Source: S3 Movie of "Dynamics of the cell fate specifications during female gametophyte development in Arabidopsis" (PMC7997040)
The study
The authors film living Arabidopsis thaliana ovules in an in vitro culture system to follow female gametophyte development, and analyse gene expression in its isolated cell types. The mature gametophyte has an egg cell and two synergid cells at the micropylar end of the ovule, three antipodal cells at the opposite (chalazal) end, and a central cell.

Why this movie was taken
It is part of the basic description of development, covering maturation after cellularization (stages FG5 to FG6). Ovules carry RPS5Apro::tdTomato–LTI6b, a plasma membrane marker; no mutant or treatment is mentioned. Left panel: membrane fluorescence in grey; right panel: bright field of the same ovule. Spinning disk confocal, one image every 5 min, played at 30 frames per second. The printed clock (hr:min, from the onset of observation) reads 00:35 in the first usable frame and 37:55 in the last. Scale bar 20 µm according to the caption. The caption says "movies", so the file may contain more than one ovule; this is unsure.

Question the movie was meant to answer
How do the cells of the female gametophyte and the surrounding ovule tissue change, if at all, in shape, size and position after cellularization?

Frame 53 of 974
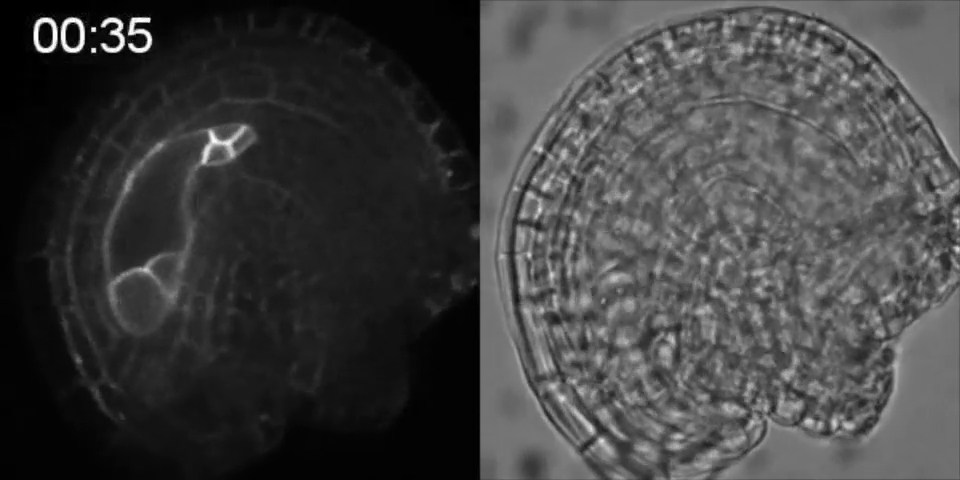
The Arabidopsis ovule encloses a seven-celled female gametophyte that has already cellularized and is now maturing for fertilization. From work on this species, one founding spore undergoes three rounds of nuclear division, then membranes and walls partition the shared cytoplasm. The synergids then attract the pollen tube, and the egg and central cell each fuse with a sperm, giving embryo and endosperm.

The membrane marker outlines all three regions here. The central cell fills most of the curved sac; its unlabelled interior is probably largely vacuole. At the chalazal end, three small antipodal cells meet at strongly labelled partitions, where the membranes of two neighbours lie too close together to resolve. At the micropylar end, this optical section shows a large rounded cell and a smaller one beside it, both bordering the central cell. Egg and synergids cannot be assigned confidently from one plane, and the third cell probably lies outside it. Integument cells form faintly labelled layers around the sac, and the bright-field view shows an intact, curved ovule.

The marker does not show nuclei, so polar nuclear fusion, which separates FG5 from FG6, cannot be judged. The film instead tests whether these cells and their surrounding tissue still grow, reshape or move once partitioned.

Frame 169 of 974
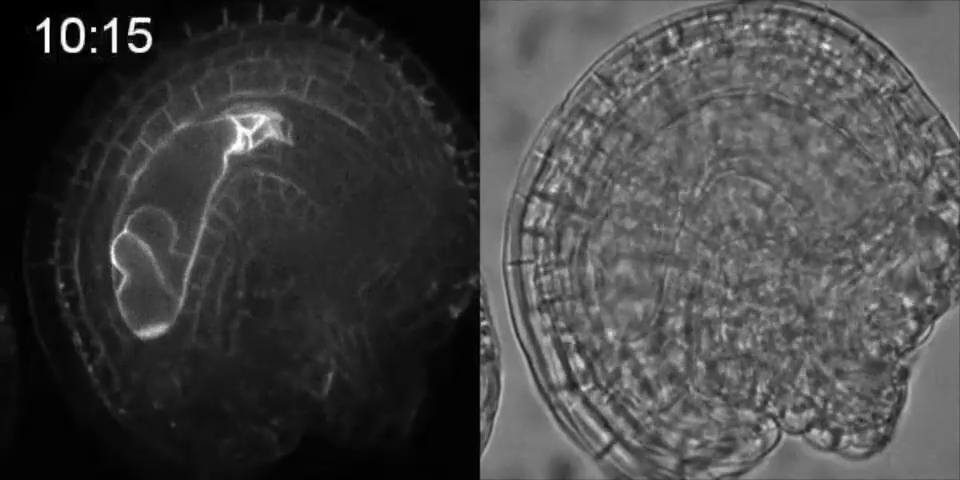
The micropylar cells are still reshaping after cellularization, probably acquiring the polarity they need for fertilization. The smaller cell starts as a shallow cap, then between about 03:00 and 04:00 pushes a rounded dome into the central cell. The dome keeps widening, by roughly half between about 04:25 and 10:15, while its neighbour lengthens along the sac and develops a notch in its outer flank. Since both cells expand into the central cell, turgor and local wall yielding are the likely drivers, although drift of the optical section may exaggerate the change.

From about 03:00, membrane label builds at the neighbour's micropylar base; it matches the flank by about 04:00 and stands out twice as strongly by 08:00. Known synergids build a folded, membrane-rich filiform apparatus there, so this cell is probably a synergid and the domed one the egg. In another ovule of the same study, the cell that domes this way switches on an egg reporter and its basal neighbour a synergid reporter.

The sac lengthens modestly as the antipodals shift chalazally. Their cluster becomes more irregular, with extra membrane behind it, either through deformation or a changed plane. They remain partitioned, and the integument layers stay orderly.

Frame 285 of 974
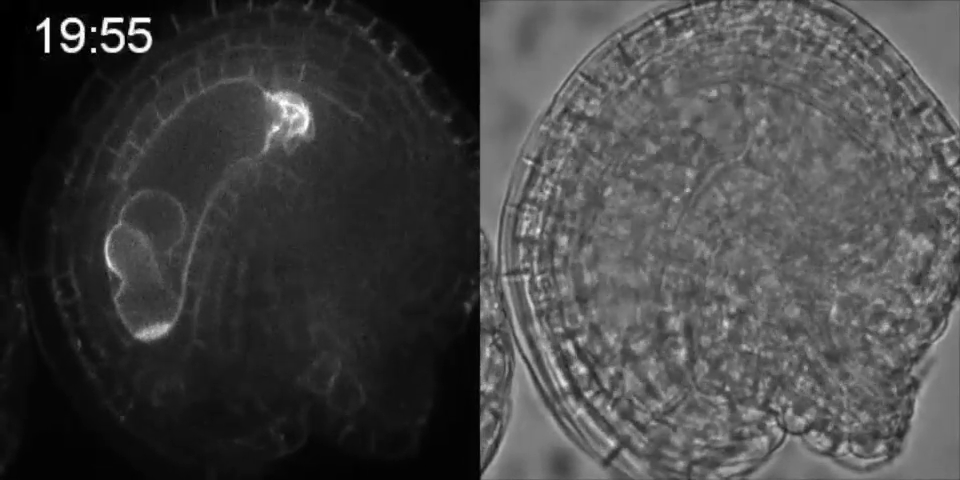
The female gametophyte keeps expanding, mainly by elongation and chalazal broadening of the central cell. The antipodals move steadily chalazally throughout, past neighbouring inner integument cells, while the micropylar base barely shifts, so this is sac growth rather than whole-ovule drift. Vacuolar turgor probably drives it, with the surrounding ovule also enlarging slightly. Nucellar tissue may yield ahead of the sac, as known in maturing ovules, but that is not resolved here.

The antipodal cluster compacts from a triangular lattice into a rounded mass, probably pushed by the central cell. Its partitions become hard to separate, partly through a changing plane, so this does not show fusion or death.

The presumed egg swells into a nearly spherical dome, widening by roughly a fifth until about 14:15 and then holding its size. Its growth therefore ends while the central cell is still lengthening. The presumed synergid keeps its notch and membrane-rich base. That base stays bright while label along the sac flank weakens, supporting a lasting micropylar specialization, probably the filiform apparatus.

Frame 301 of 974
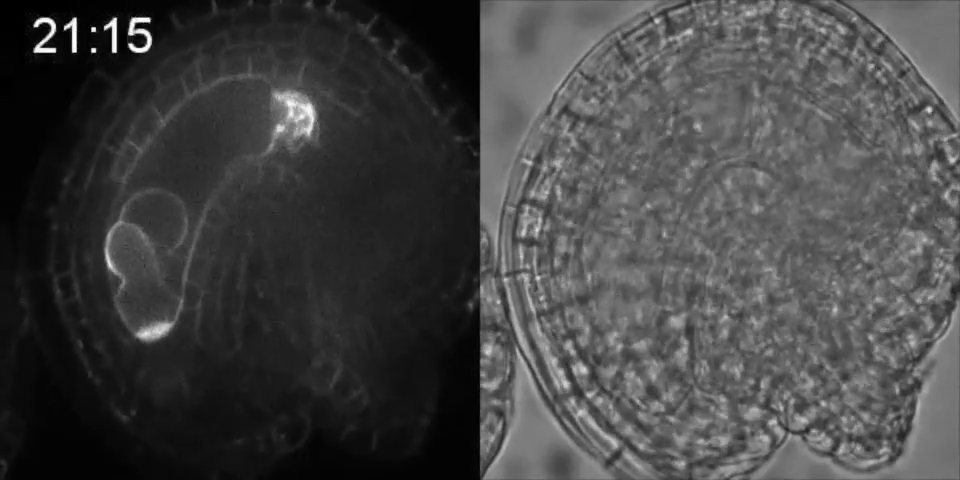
The female gametophyte is still lengthening, but slowly, and its overall architecture holds. Over these 80 minutes the antipodal cluster moves only slightly further chalazally while the micropylar base stays in place, so the central cell continues to take up the added length. This fits sustained turgor-driven growth rather than a sudden rearrangement.

The antipodals' boundary with the central cell becomes somewhat smoother, and small dark cell interiors remain visible between strongly labelled membranes. This supports persisting partitions and argues against fusion, although one plane cannot count the cells.

The presumed egg has essentially stopped enlarging for now and keeps its thin, rounded border. The presumed synergid also keeps its notch and bright micropylar base. Its interior carries more diffuse signal than the egg or central cell, probably because it has denser cytoplasm and endomembranes where they contain large vacuoles, as is typical of a secretory synergid. Higher marker expression could also explain this.

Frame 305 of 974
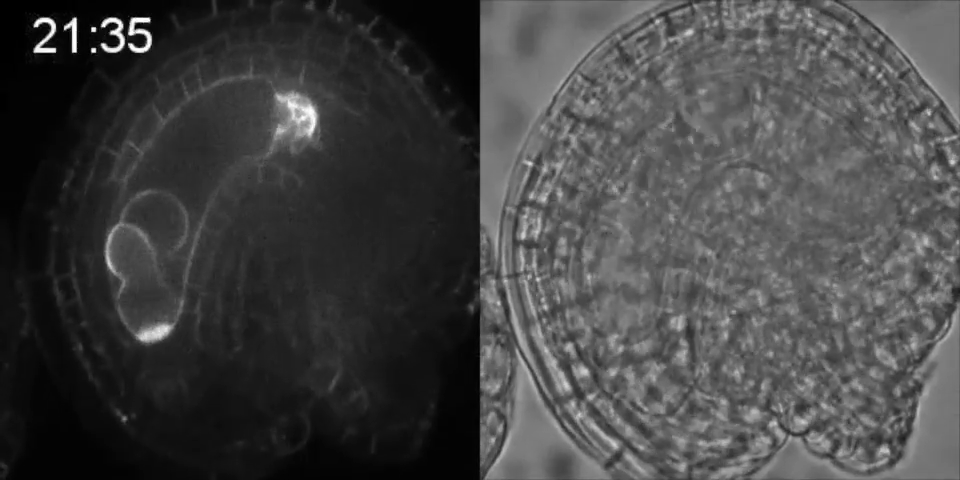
The female gametophyte shows no clear change over these 20 minutes. The egg keeps its dome, the synergid keeps its notch, and the central cell holds its curved outline. This fits the slow growth described earlier, where wall yielding adds length over hours; any further chalazal shift of the antipodals is too small to separate from sample or focus drift.

The optical plane does change slightly, since integument cells beneath the chalazal part of the sac become sharper while the bright-field texture also alters. The antipodal membranes look rearranged over the same interval, so this is probably a different slice through their partitions rather than cell movement. The synergid's micropylar patch survives the shift as a thick, bright band. It therefore probably extends in depth, as expected of the folded membrane of a filiform apparatus, rather than being one membrane caught edge-on.

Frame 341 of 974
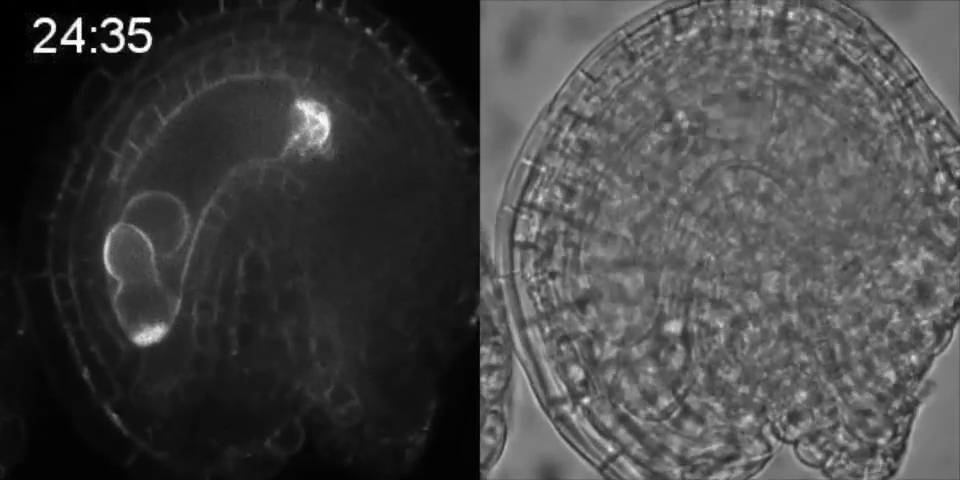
The central cell is still accommodating slow, sustained sac growth. Over these three hours the antipodals move chalazally in small, steady steps while the micropylar base edges slightly the other way, so the sac lengthens by a few percent. This continues the earlier trend, which the last 20 minutes were too short to reveal, and again fits vacuolar turgor acting on yielding surroundings.

The antipodal cluster takes on a more crescent-like outline, strongest on its chalazal side, perhaps under pressure from the central cell. Its internal partitions persist, though a shifting optical plane also alters their pattern.

The egg holds its size and dome, so micropylar growth has stopped while chalazal lengthening goes on. The synergid keeps its notch and membrane-rich base. I described its interior too simply: diffuse label is stronger in the chalazal lobe and weaker below the notch. Because mature Arabidopsis synergids typically carry their vacuole chalazally, denser cytoplasm is a doubtful explanation, and a second micropylar cell overlapping in depth remains possible.

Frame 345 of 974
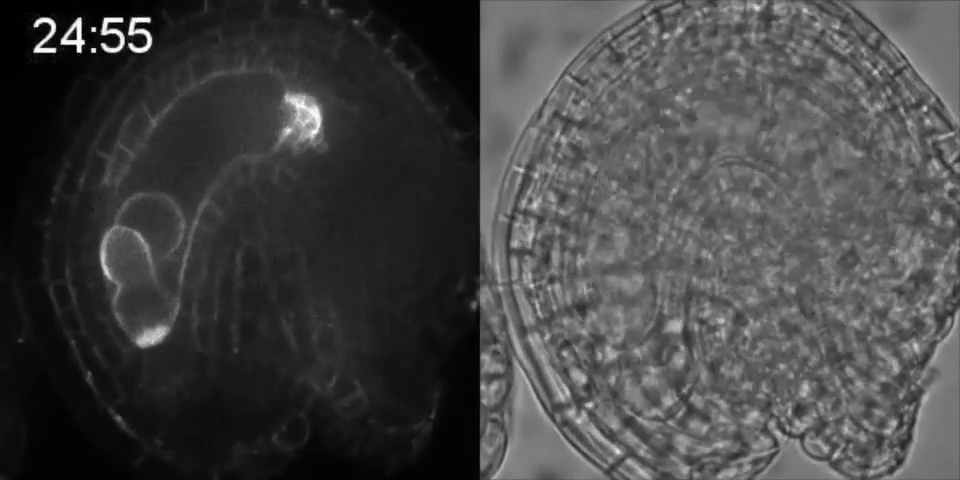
The female gametophyte keeps its cell arrangement over these 20 minutes, with no clear growth or reshaping. The antipodals swing back toward the egg side and the integument cells beside the central cell swing with them, while the egg apparatus hardly moves and the distance from antipodals to micropylar base is unchanged. A brief displacement of the whole ovule precedes this, so it has probably turned or tilted slightly, and the sac has not contracted. Vacuolar turgor still seems to hold the central cell distended.

The tilt also sharpens some integument walls and opens the antipodal cluster's lattice a little, so dark cell interiors show between labelled partitions. These cells remain separate and intact at a stage when antipodal loss might be suspected.

The presumed synergid keeps its membrane-rich base and notch. The brighter chalazal lobe still ends at the notch, with no distinct membrane crossing there, so this plane still cannot tell one constricted cell from two overlapping ones.

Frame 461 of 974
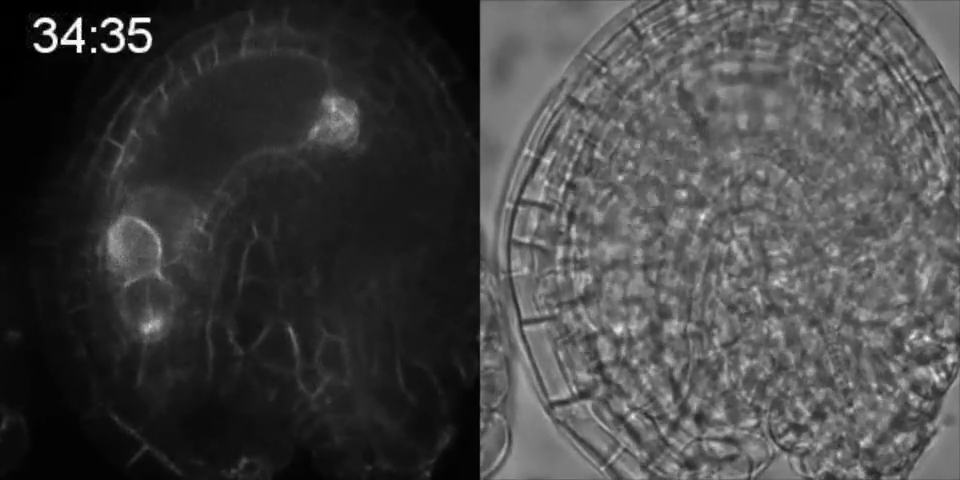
The optical section drifts gradually through the egg apparatus, exposing parts of the synergids that were hidden. From about 30:00 a membrane becomes clear at the notch, and by 34:35 it arches between the bright chalazal lobe and the basal compartment. It lies where the lobe starts to stand free of the sac wall, so it is probably the rim where the central cell's membrane turns in against the synergid; two synergids overlapping in depth could also produce it. The lobe is probably still synergid, because in another ovule of the same study a synergid membrane reporter fills a notched profile like this one, chalazal lobe included, with the reporter-marked egg beside it. A faint lengthwise membrane in the basal compartment runs down to the membrane-rich base, as expected where two synergids abut at a shared filiform apparatus.

The presumed egg's dome blurs from a rim into a diffuse disc, as its membrane would when sectioned near its surface; this does not show death or division.

The central cell probably keeps lengthening, as the antipodals advance chalazally while the base shifts little. The antipodals persist, though their partitions look softer in this section, and the ovule's outline enlarges slightly.

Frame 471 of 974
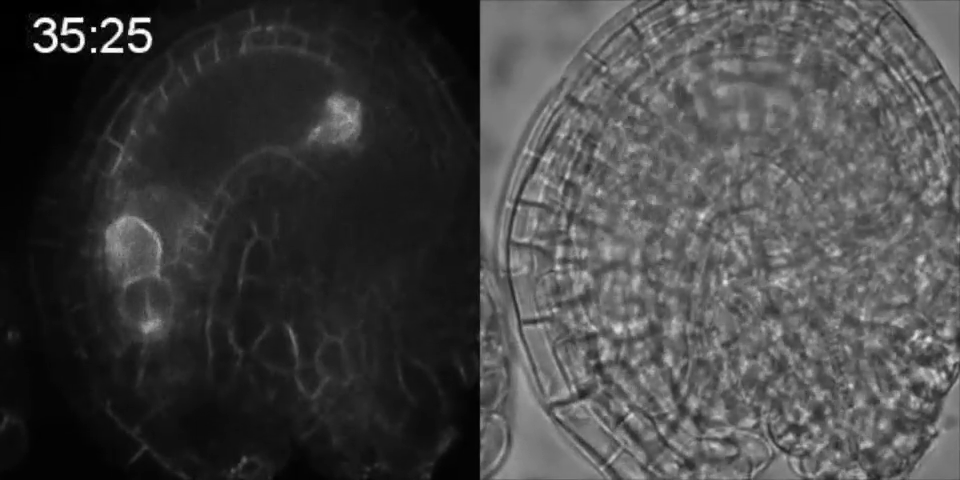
The female gametophyte holds its architecture over these 50 minutes, with no resolvable growth: the antipodals and micropylar base keep almost the same spacing, so any continued turgor-driven lengthening is too slow to detect here.

The basal micropylar compartment now supports a paired-synergid reading better. Its lengthwise membrane becomes clearer, running from the arched boundary toward the membrane-rich base and separating two dark interiors. Two synergids pressed together would give this pattern, with their shared filiform apparatus at the base. Because the arch was already present, the section has more likely moved closer to the partition than a new wall formed.

The bright lobe beyond the arch is probably the free chalazal end of a synergid, its diffuse label coming from membrane cut obliquely close to the cell surface. The adjacent dome, the likelier egg, is still a faint disc. The antipodals persist as a compact, labelled cluster with no sign of loss.

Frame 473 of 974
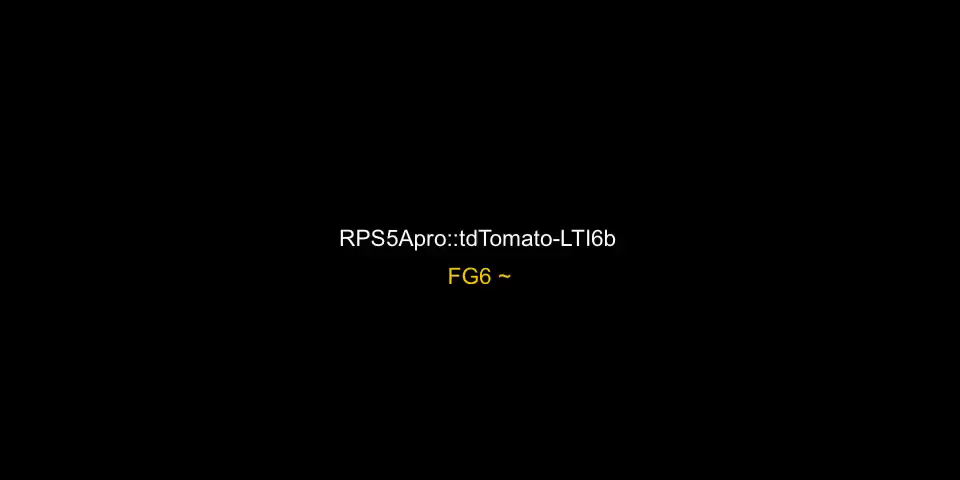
The first ovule's record ends here, with its female gametophyte still intact at 35:25. A title card replaces the tissue, so no cell change can be read from this frame. Over that record the central cell lengthened, the micropylar cells grew early and then settled, and the antipodals moved chalazally without visible loss.

The card announces the same membrane marker from FG6 onward, whereas the card that opened the film labelled the first record FG5 onward. FG6 is the stage after the polar nuclei have fused, when the central cell holds a single secondary nucleus. The cards do not date the fusion and this marker cannot show it.

The next sequence may be a different ovule, so differences across the break should not be read as development. It can test whether sac elongation continues in a more mature gametophyte and whether the antipodals persist. Classical staging places their degeneration after FG6, but other work reports that they are not lost right after fertilization as once thought [PMC5119737].

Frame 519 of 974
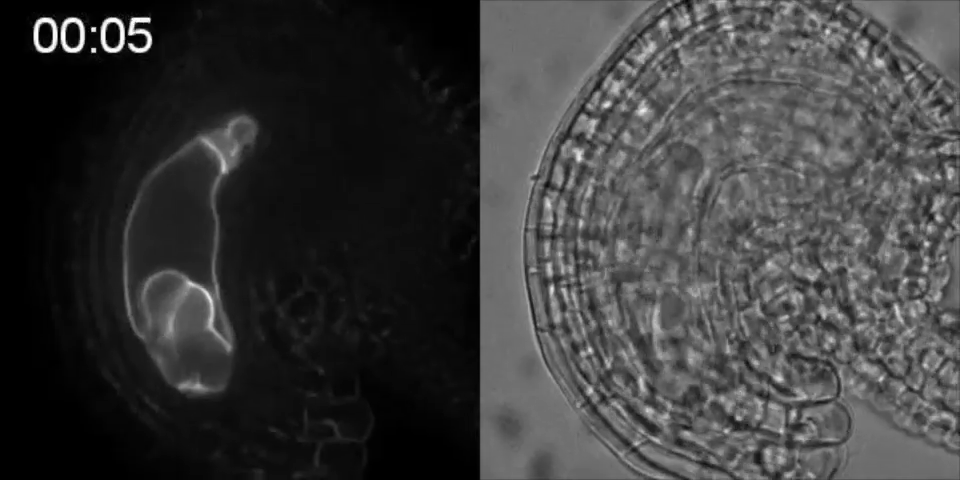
A second FG6-stage record opens with the female gametophyte cellularized and expanded, and its clock restarted at 00:05. This is probably another ovule, so the differences from the first are a new baseline and not growth across the title card.

The central cell dominates the sac as a smooth, curved chamber with little internal label, consistent with a large vacuole pressing its cytoplasm to the edge. At the micropylar end, two rounded lobes bulge into it above a broader basal compartment. A short, intense membrane patch marks the micropylar pole, where the synergids' filiform apparatus is expected. The lobes probably include the egg and part of a synergid, but overlapping membranes prevent firm assignment.

The antipodals form a narrow chalazal outgrowth behind a bright boundary, with at least one small, dark-centred cell visible. They therefore persist at the start of this record. The integuments label only faintly but curve around the sac in orderly layers.

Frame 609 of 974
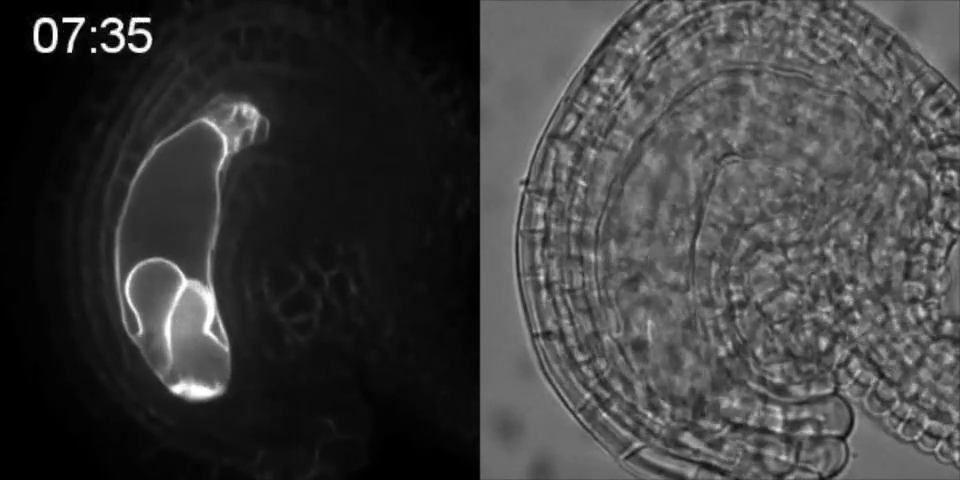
The egg apparatus and central cell are still enlarging slowly after FG6. The sharp dome and added antipodal partitions at 01:15 mainly reflect a better optical plane, since integument cells near the micropyle lose focus at the same time. After that, the dome broadens and rises slightly into the central cell, while the sac's outer flank bulges outward and the antipodals edge chalazally. The ovule surface also moves slightly outward, so turgor and wall yielding probably act alongside growth of the integuments.

The new plane shows one continuous membrane from the cleft between the lobes toward the micropylar pole, so two neighbouring cells now resolve. The cell with more diffuse label sits over the membrane-rich base and is probably a synergid; the dome is the likelier egg, though a second synergid remains possible. That base becomes a thick, fringed band, suggesting continued filiform apparatus elaboration, although general brightening contributes. The antipodals remain partitioned, without visible degeneration.

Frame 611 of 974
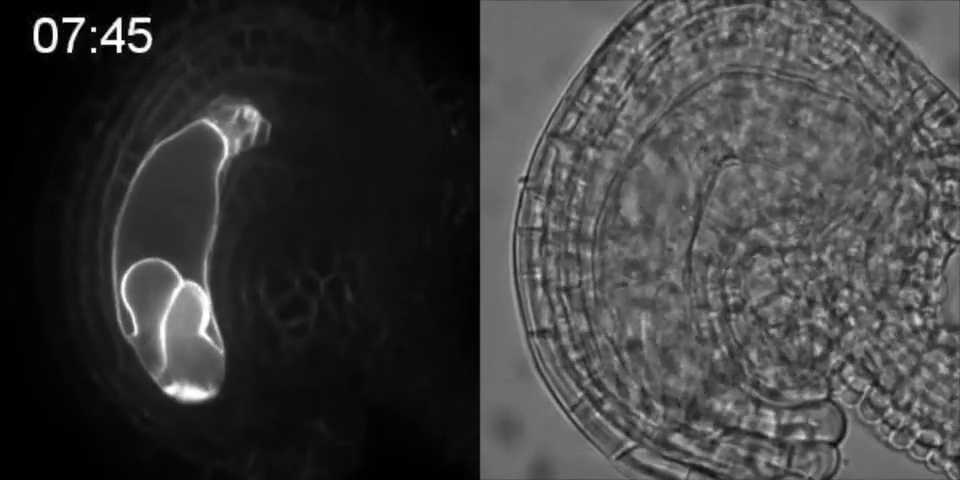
The female gametophyte does not measurably grow or rearrange in these ten minutes. The egg apparatus and its micropylar base shift outward together with the integuments while the antipodals stay almost still, so the ovule has probably tilted about its chalazal side. The bright-field texture changes too, indicating a slightly different section.

That section clarifies how the cells fit together. The partition between the two micropylar cells is sharper and runs continuously almost to the membrane-rich base. The broad cap of the presumed synergid thins to a cleaner line, so its earlier thickness was mostly membrane cut obliquely. Narrow wedges of central cell appear to reach down between both lobes and the sac wall, suggesting that the micropylar cells are anchored near their bases while their chalazal ends protrude freely.

The presumed synergid still grades from a brighter lobe to a dimmer base with no membrane crossing, so it may be one cell or may overlap the second synergid in depth. The assignments stay provisional, but another ovule in this study has the same layout, with the dome's nucleus at its chalazal end, as is typical of an egg.

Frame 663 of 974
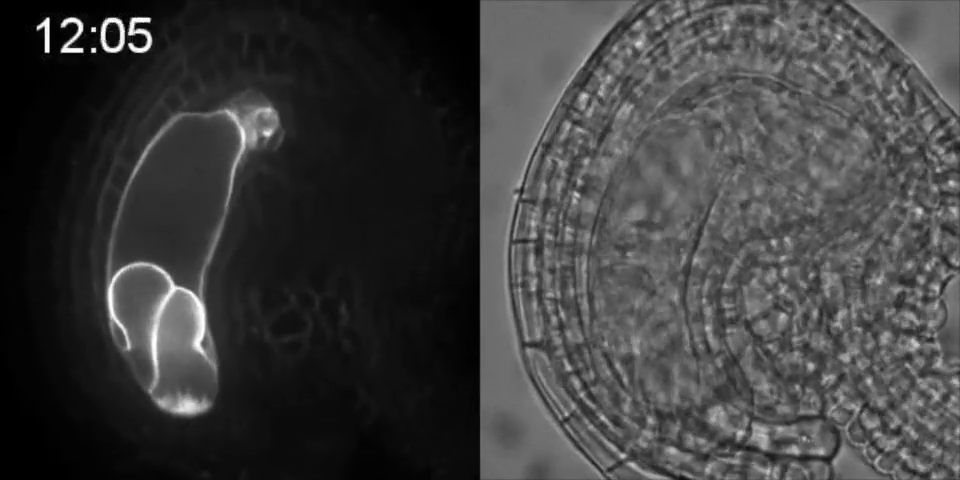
The female gametophyte resumes clear growth, and the central cell accounts for most of it, its sectional area rising by about a quarter in little over four hours. The speed-up begins near 08:30, and the chalazal end broadens from a taper into a wide shoulder, most obviously after about 11:00, as the antipodals move further chalazally. The micropylar base moves the opposite way together with nearby integument cells, so tilt or ovule growth contributes to the separation, but neither explains the widening sac. Vacuolar turgor acting on yielding nucellar and inner integument tissue probably drives this.

The dome widens slightly, mostly before about 09:35, and presses against the sac flank by about 10:00, narrowing the central cell wedge between them. The egg apparatus otherwise grows little and travels with its base.

The basal band dims, so the membrane-rich projections that already fringed it stand out more clearly, reaching into the presumed synergid. They resemble the finger-like wall ingrowths known in filiform apparatuses; the dimming is probably a changed plane and does not show new projections.

The antipodals compact, and a small ring-shaped membrane profile becomes distinct among them. It may be one cell rounding or a new slice, but the cluster persists.

